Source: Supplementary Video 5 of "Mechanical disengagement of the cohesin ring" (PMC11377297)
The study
The authors use purified fission yeast cohesin, a ring-shaped complex, in a flow cell with no cells present. They combine TIRF fluorescence microscopy with optical tweezers to apply force to cohesin on DNA, or to cohesin between two DNAs.

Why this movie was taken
It shows the two-DNA assay with a single-stranded second DNA. λ-DNA is tethered to the surface at both ends and loaded with cohesin, which then captures a biotinylated circular ssDNA (M13mp18, 7.2 kb). A 1 µm streptavidin-coated bead attached to the ssDNA is held in the optical trap and displaced relative to the λ-DNA, perpendicular to it, at 0.16 µm/s in force-ramp measurements. Sytox Orange makes DNA and beads visible in this type of experiment; cohesin carries a separate dye (LD655), and the caption does not say it is shown. Single greyscale panel. Printed clock in min:s, from 00:00 to 00:49; scale bar 5 µm.

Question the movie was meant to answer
How does the connection between the ssDNA-bound bead and the λ-DNA respond to applied force?

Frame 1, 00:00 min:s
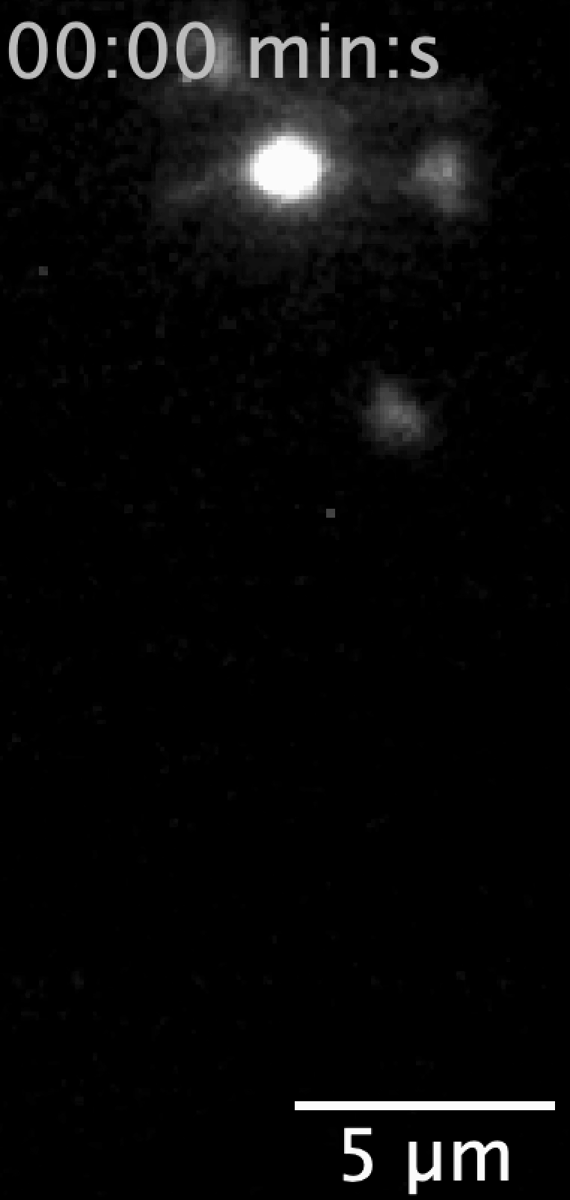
Cohesin is a ring built from Psm1, Psm3 and the kleisin Rad21, with Psc3 bound to the kleisin. In cells it holds sister chromatids together against spindle pull. In earlier biochemical work, fission yeast cohesin already loaded on double-stranded DNA captured a second DNA only if that DNA was single-stranded, with help from its loader and ATP, which suggests that cohesion could begin on exposed ssDNA at replication forks. Here that two-DNA state is rebuilt from purified parts, in series: surface anchors, λ-DNA, cohesin, circular ssDNA, streptavidin bead, optical trap. Pulling the bead sideways should first take up slack, then bend the λ-DNA into a V and load the cohesin link. The link could hold, slide along the λ-DNA or give way, although a broken biotin bond or surface anchor would also end the connection.

At the start the bead appears to sit at or very near the λ-DNA, since a faint, Sytox-stained streak extends from its side and weaker signal lies across from it. No V is drawn out, so the tether is probably slack or under little force. The dimmer patches nearby are probably other DNA. Cohesin and ssDNA cannot be resolved, so their link is still inferred; only the λ-DNA following the bead would reveal it.

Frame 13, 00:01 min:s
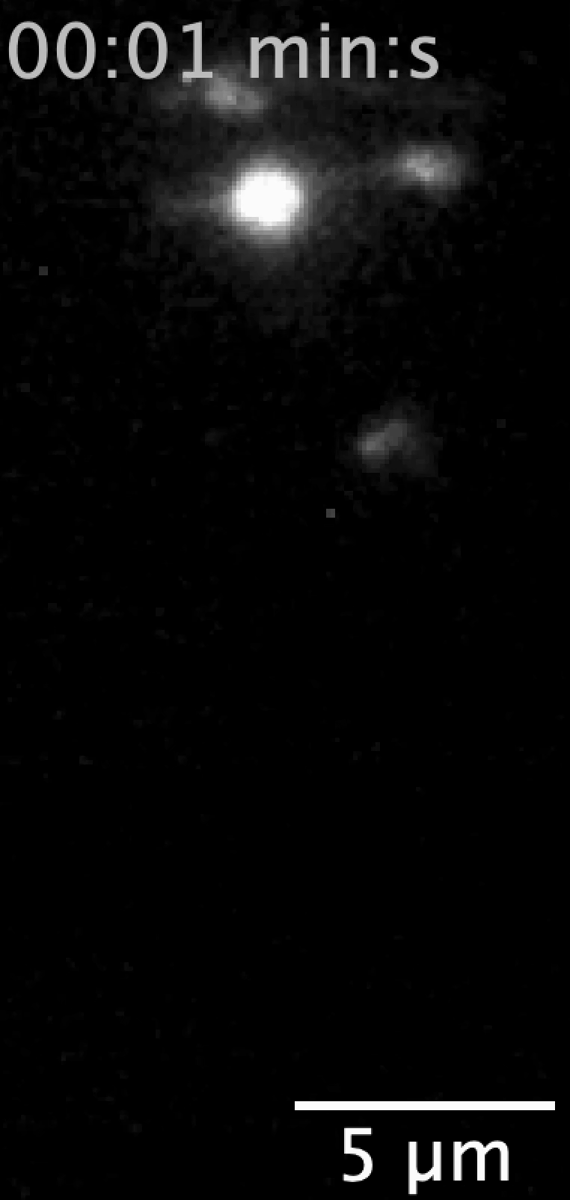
The bead is probably still loose, wandering on a tether beside the λ-DNA, so cohesin is unlikely to carry much force yet. It moves about 0.7 µm in just over a second and reverses along the λ-DNA axis on the way. That fits thermal motion or residual flow acting on a tethered bead better than a steady 0.16 µm/s ramp, and nothing here shows the trap pulling.

The faint λ-DNA streak on one side now runs almost level into the bead, and on the other side weak signal seems to rise toward the neighbouring patch. If both are parts of one molecule, its middle follows the bead, as a cohesin–ssDNA link would require. The bend is too shallow and dim to be sure, and DNA stuck directly to the bead would look the same.

The nearby dim patches change shape and shift by up to a similar distance, as loosely tethered DNA coils would under thermal motion or residual flow, so the bead's displacement alone proves little.

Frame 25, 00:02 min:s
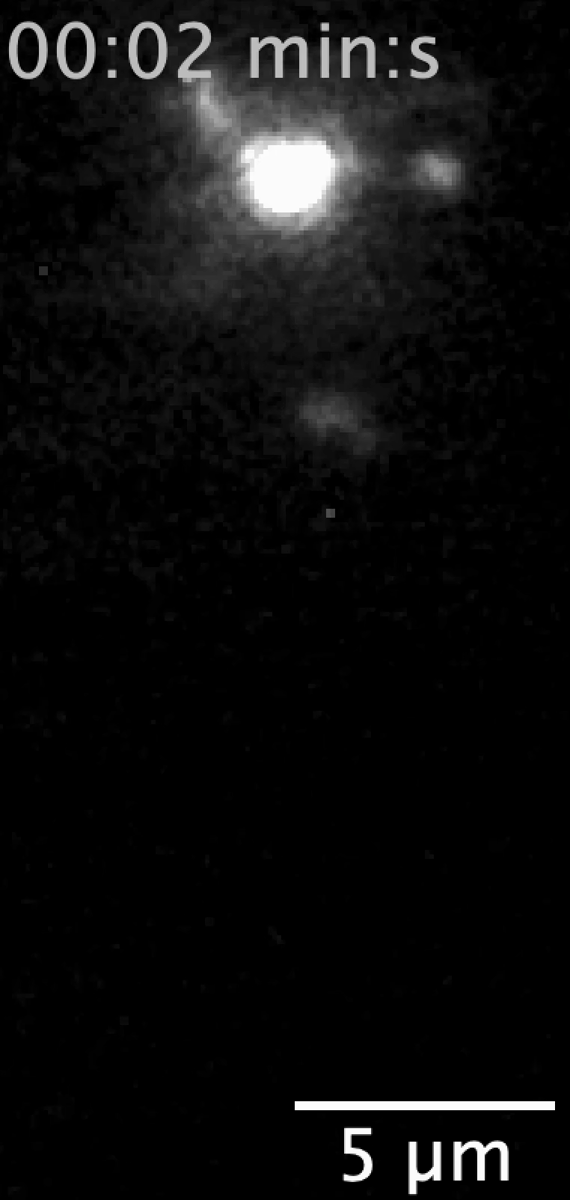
The bead has probably just been caught by the optical trap, and the cohesin link is not yet being pulled. The bead first drifts about 0.4 µm farther, then jumps roughly 0.65 µm back within about half a second. A jump toward the trap centre explains this better than free wandering, though a single step is not proof.

With the jump the bead looks larger and brighter and gains a wide haze, while the neighbouring DNA patches do not brighten. It has therefore probably been drawn to a new height as well, where TIRF excitation reaches it differently, so this need not mean it gathered more DNA.

The faint level streak that might have been a λ-DNA arm is lost as the haze spreads over it, so its disappearance does not show that the DNA let go. The patch beside the bead has lengthened toward it, which could be DNA drawn toward the bead or a loose coil fluctuating nearby. With no clear pair of arms meeting at the bead, the cohesin–ssDNA connection remains untested.

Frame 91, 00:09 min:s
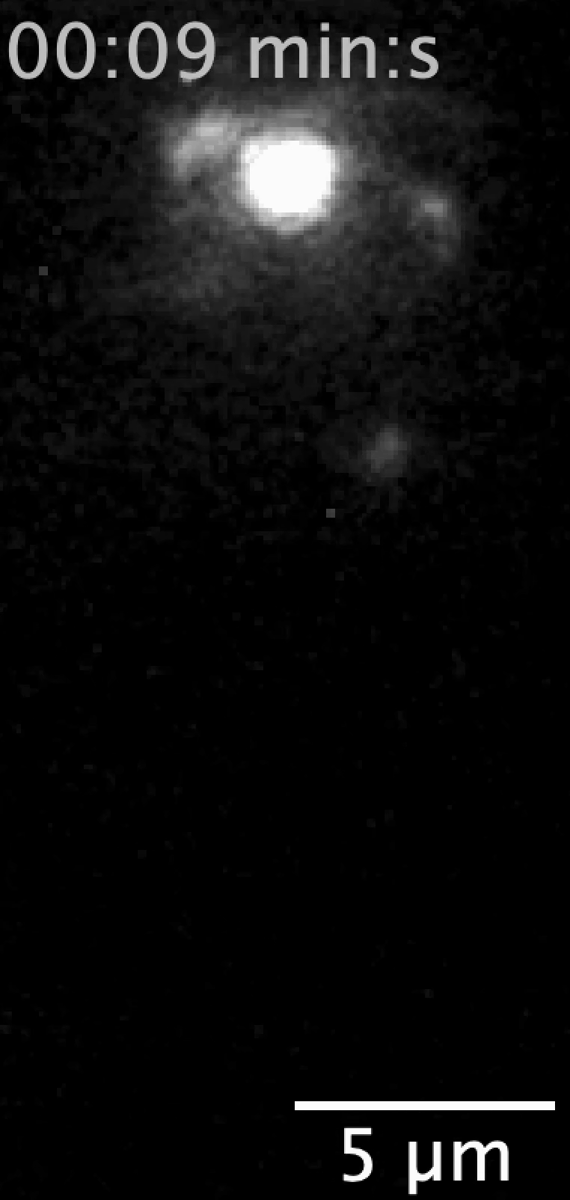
The trap now holds the bead firmly, but the cohesin link is still not visibly loaded. The bead's scatter has fallen from about 0.3 µm in the first two seconds to about 0.02 µm, as a trap confining it would produce. A stage moving at 0.16 µm/s throughout these seven seconds would carry the surface-attached DNA about 1.1 µm one way. The most distant DNA, averaged over its swings, shows no clear drift, so the ramp has probably not run for most of this time.

These DNAs alternate between compact spots and streaks 1–2 µm long, changing direction within a second. That fits λ-DNA attached at only one end, coiling and uncoiling thermally. At about 4 s, one briefly reaches the bead's side, then retracts.

A doubly tethered λ-DNA meeting the bead cannot be distinguished in the bead's glare and haze. The level streaks seen in the first second were lost when that haze appeared, so they could have been λ-DNA arms or passing coils. The steady bead shows that the trap holds it, not that cohesin connects it to λ-DNA.

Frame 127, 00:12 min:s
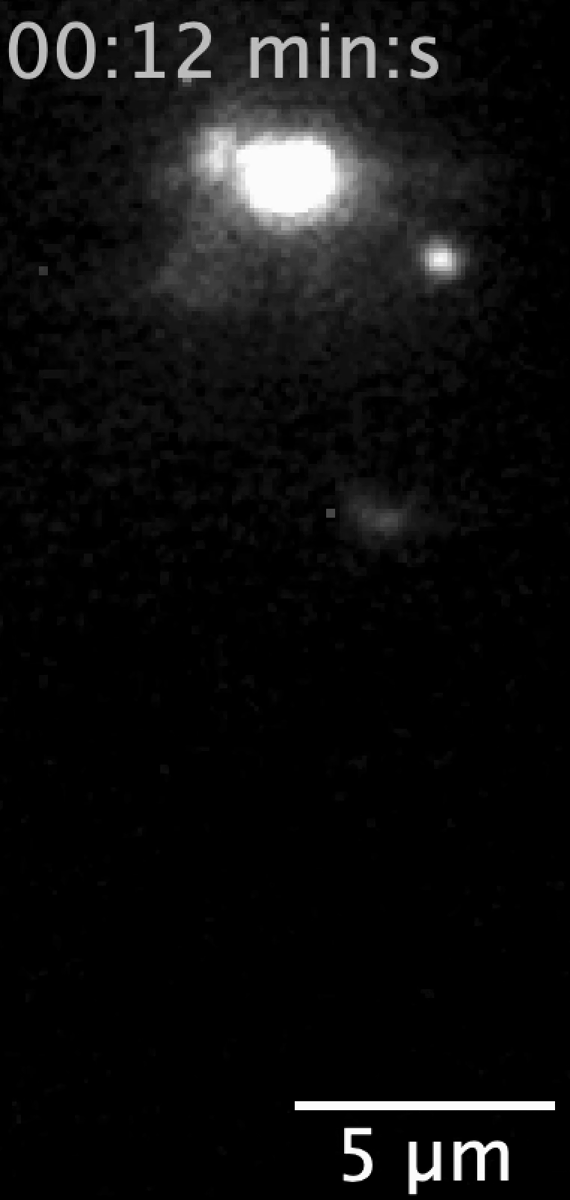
The stage has probably begun to carry the surface-anchored DNA away from the trapped bead, though the cohesin link is not yet visibly loaded. At 9–10 s a faint, nearly straight strand runs sideways from the bead's far side, the side opposite the direction in which the DNA moves. It is stretched as a DNA anchored at both ends would be. By 12 s it is fainter and roughly level with the bead's middle, having moved about 0.9 µm. The distant DNA, averaged over its swings, has moved about 0.8 µm the same way, so shared stage motion of nearly 0.3 µm/s explains both better than coil fluctuation. That is faster than the stated 0.16 µm/s ramp.

The strand moves past the bead without being held back, so it is more likely a neighbouring doubly tethered DNA than the λ-DNA linked to the bead. The bead does not follow, as expected for a trap fixed in place.

The coil beside the bead gathers into a compact, brighter Sytox-stained spot, probably because it contracted or came nearer the surface. No V of λ-DNA is clear yet, so slack is probably still being taken up.

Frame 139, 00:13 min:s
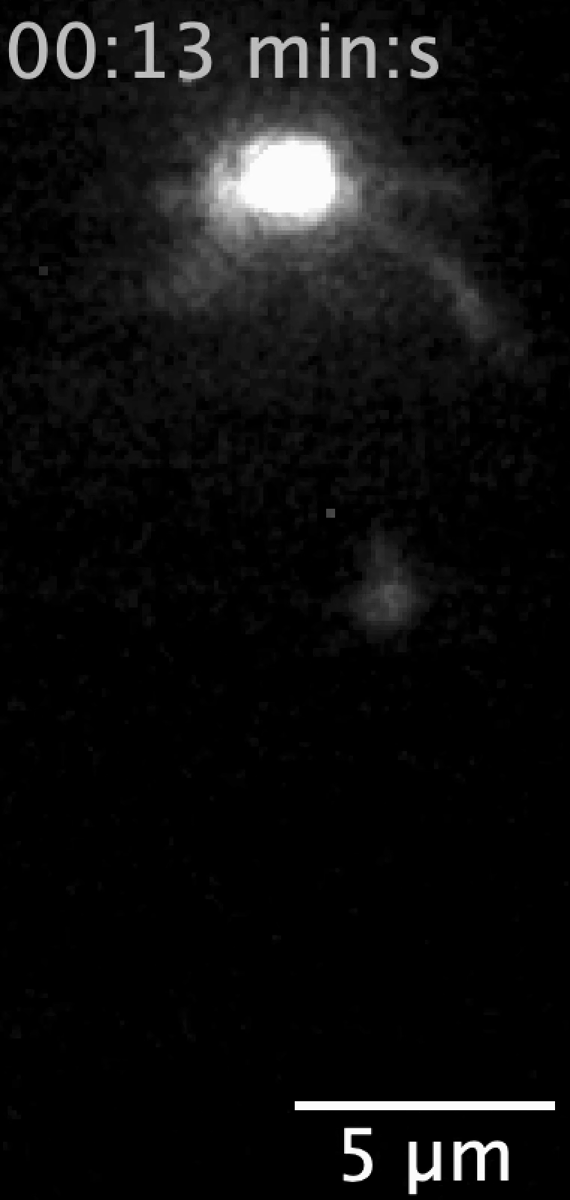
The first plausible sign of a bent λ-DNA appears as the stage moves on, although a free DNA coil could mimic it. The trap still holds the bead, while the compact Sytox-stained spot beside it opens within about a second into a curved strand about 3–4 µm long that leads from the bead's flank along the pull. This could be one λ-DNA arm. On the opposite side the signal is still mostly diffuse haze, which has been there since the bead was trapped, so a second arm is not established. A well-tensioned arm should be straight, so any force on cohesin is probably low.

The distant DNA jumps about 1.5 µm along the pull within this second, far more than the roughly 0.3 µm that the stage motion of the past few seconds would give. Most of that jump is therefore the coil swinging on its anchor, not a burst of pulling. The straight neighbouring strand stays faintly visible level with the bead, still being carried past it. Cohesin's contribution remains inferred.

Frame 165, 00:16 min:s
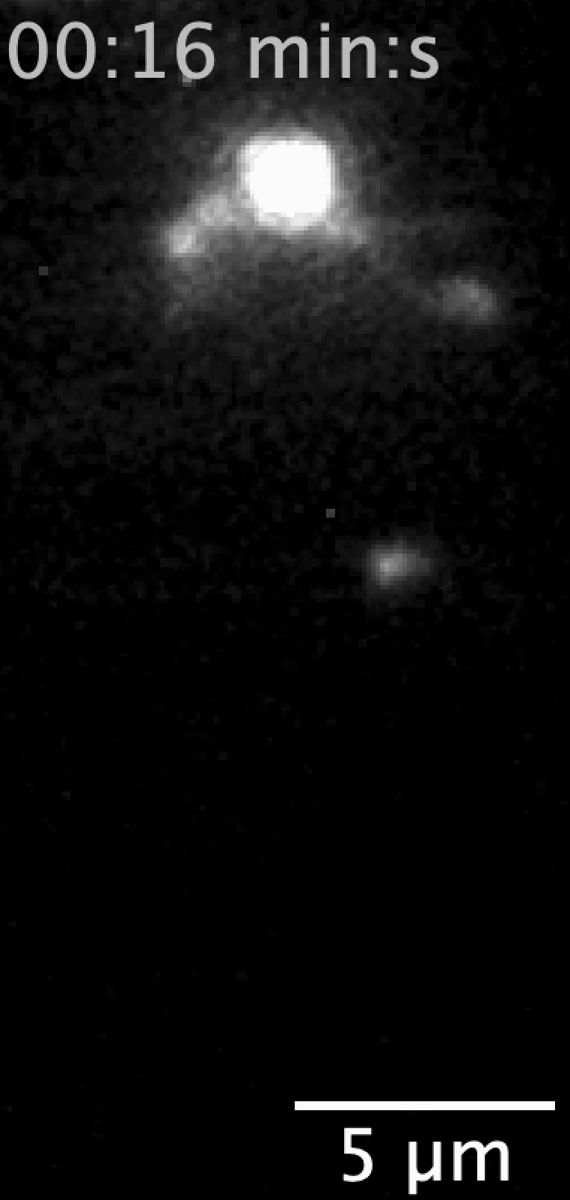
The bead now looks like the apex of a slack λ-DNA V, so the cohesin link may be starting to follow the pull, but any load is probably low. Near 15 s, Sytox-stained strands slope away from both flanks in the direction in which the stage carries the DNA, as the two arms would. They do not settle into straight, evenly stained arms. On one side the curved strand condenses, lengthens, then ends as a compact coil about 4 µm away, with only faint signal leading back. On the other, a bright clump against the bead gives way to a strand reaching about 2 µm outward. Two singly anchored DNAs coiling beside the bead could look much the same.

The bead stays put. The distant DNA falls back about 0.7 µm from its outlying position at 13 s, yet averaged over its swings it lies about 1 µm farther along the pull than three seconds ago. The straight neighbouring strand has also moved, from the bead's middle to its lower edge. Stage motion therefore continues, and the λ-DNA's slack is probably still being taken up.

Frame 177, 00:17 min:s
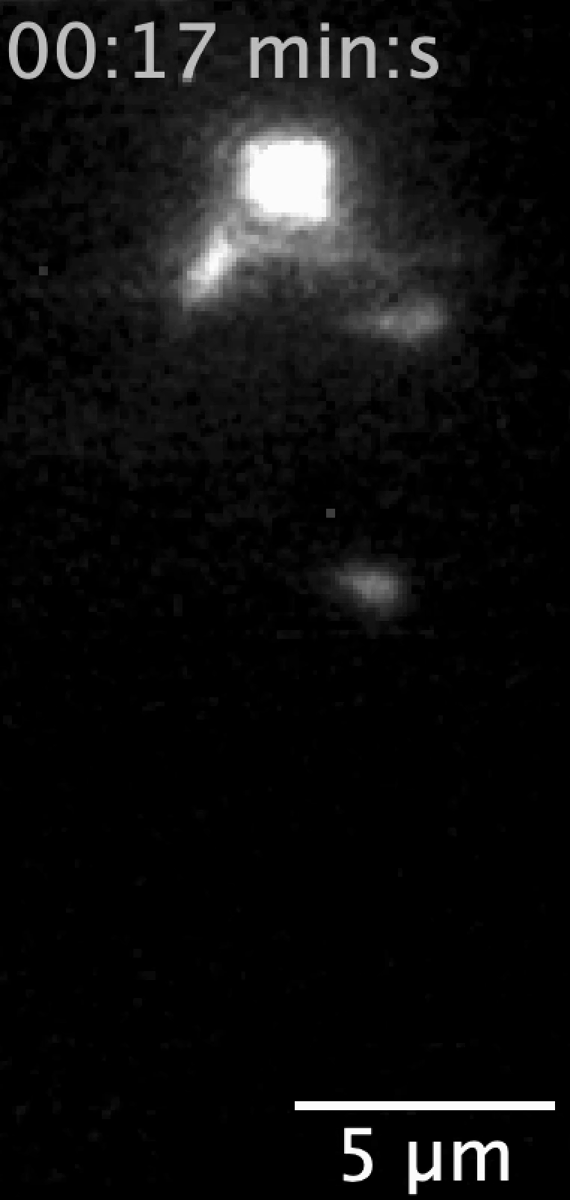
The stage keeps carrying the surface-anchored DNA past the trapped bead, and the DNA around the bead keeps relaxing and stretching as low-tension coils do. The DNA against the bead's flank first gathers into a compact, bright Sytox-stained spot, then opens within about a second into a straight streak roughly 1.5 µm long, sloping away from the bead. A λ-DNA arm under steady load should not collapse like this, so the streak is more likely a mobile coil, possibly lying over an arm.

On the other side, the separate coil swings away, then ends about 1 µm closer and stretched sideways, as a singly attached DNA could.

A faint band now passes beneath the bead between these DNAs. The straight neighbouring strand was level with the bead a few seconds ago and has been moving this way steadily, so the band is most simply that strand emerging from the glare. Slack λ-DNA could overlap it. The DNAs do not move in step within this one second because their swings exceed the roughly 0.3 µm of stage travel expected, so this interval alone cannot test the stage. The cohesin link has probably not yet met much resistance.

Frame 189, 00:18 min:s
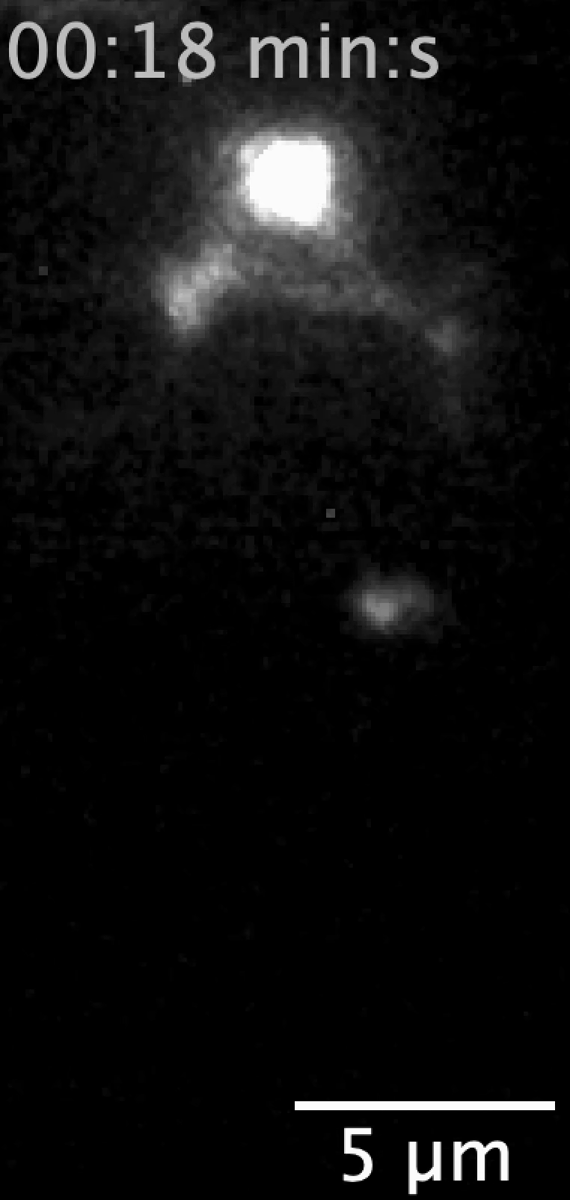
The λ-DNA is probably now bending around the bead, though any force reaching cohesin is still likely to be low. A clearer Sytox-stained arch slopes from the bead's underside to the coil about 4 µm away, which has dimmed and spread. Part of this arch is probably the neighbouring strand that has just passed beneath the bead. But its outer end runs on past the level where that strand ends, so some of it should belong to another molecule, and a slack λ-DNA arm leading to the coil is a good candidate. Overlap with a separate coil would look similar.

The DNA on the other flank still behaves as slack polymer: its streak collapses into a spot against the bead, then opens into a broad clump farther out, all within about a second. A tensioned arm should stay straight.

The bead holds still while all three coils end roughly 0.3–0.6 µm farther from it. Stage travel at the recent rate would give about 0.3 µm, so the shared direction fits continued pulling with coil motion added. A dim gap separates part of the arch from the bead, so its attachment through cohesin remains inferred.

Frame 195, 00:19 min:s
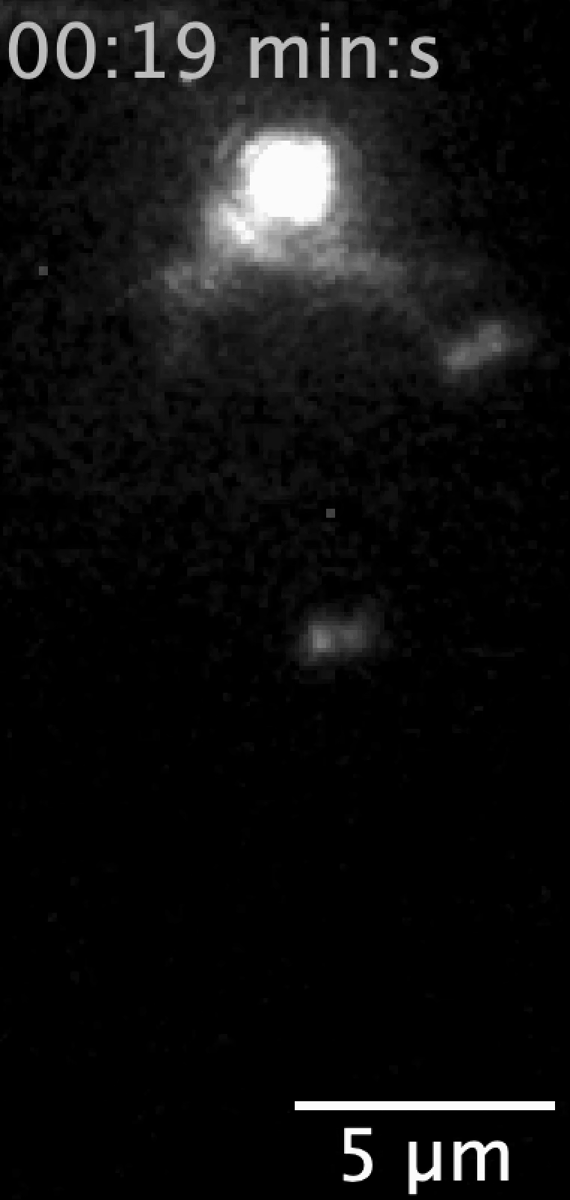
Two DNAs probably overlap beneath the trapped bead: the neighbouring strand being carried past it, and a slack λ-DNA bent toward it. The faint Sytox-stained band persists while the coils rearrange. Its middle lies about 0.5 µm closer to the bead, narrowing the dim gap seen at 18 s, and one end still meets the level where the neighbouring strand ends. At the opposite end, a weak tail runs farther along the pull than the band itself, as a λ-DNA arm sloping to a more distant anchor would. The band is too diffuse to be taut, so force on cohesin is probably still low.

The clump on one flank gathers back into a bright spot against the bead, leaving faint signal farther out. On the other side, the coil opens into a streak about 1.3 µm long that tilts across the slope rather than continuing it, so it is more likely a neighbouring DNA than a tensioned arm.

The bead stays put. The distant DNA shifts about 1 µm sideways and 0.6 µm along the pull, mostly coil fluctuation, since the stage should travel less than 0.2 µm in this half-second.

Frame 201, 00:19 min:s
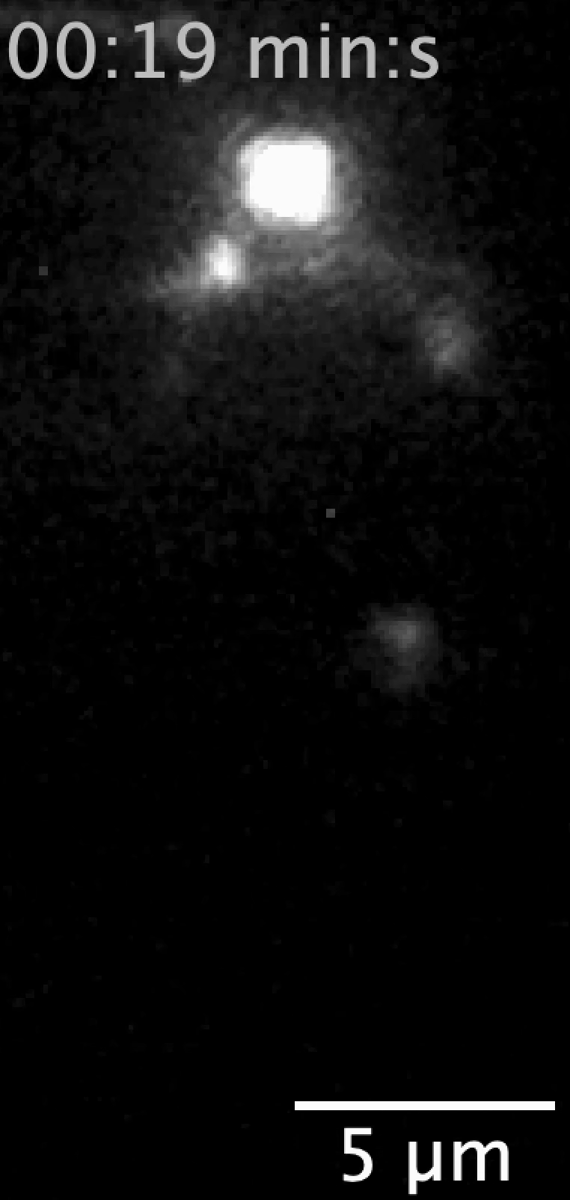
The λ-DNA shows no sign of tightening, so the cohesin link is probably still under little force. Within less than a second, the band beneath the bead thins and dims, while a faint slope still runs from the bead's lower flank toward the coil on one side. That coil has rounded up and now lies closer to the slope's line. This weakens my last argument that it is a neighbouring DNA, though chance overlap remains possible. The flatter part of the band is still best explained by the neighbouring strand passing beneath the bead, with weak signal beyond it on both sides marking possible λ-DNA arms.

On the other flank, the Sytox-stained DNA condenses into a compact spot about 0.7 µm farther from the bead, with a weak tail pointing outward. DNA held directly on the bead should not separate so readily, so this spot is probably a mobile coil rather than the cohesin–ssDNA junction.

The bead stays put. The distant DNA shifts about 1.3 µm sideways and the nearer coil moves the opposite way, which is independent thermal motion. The interval is too short to judge the stage, which should move less than 0.2 µm.

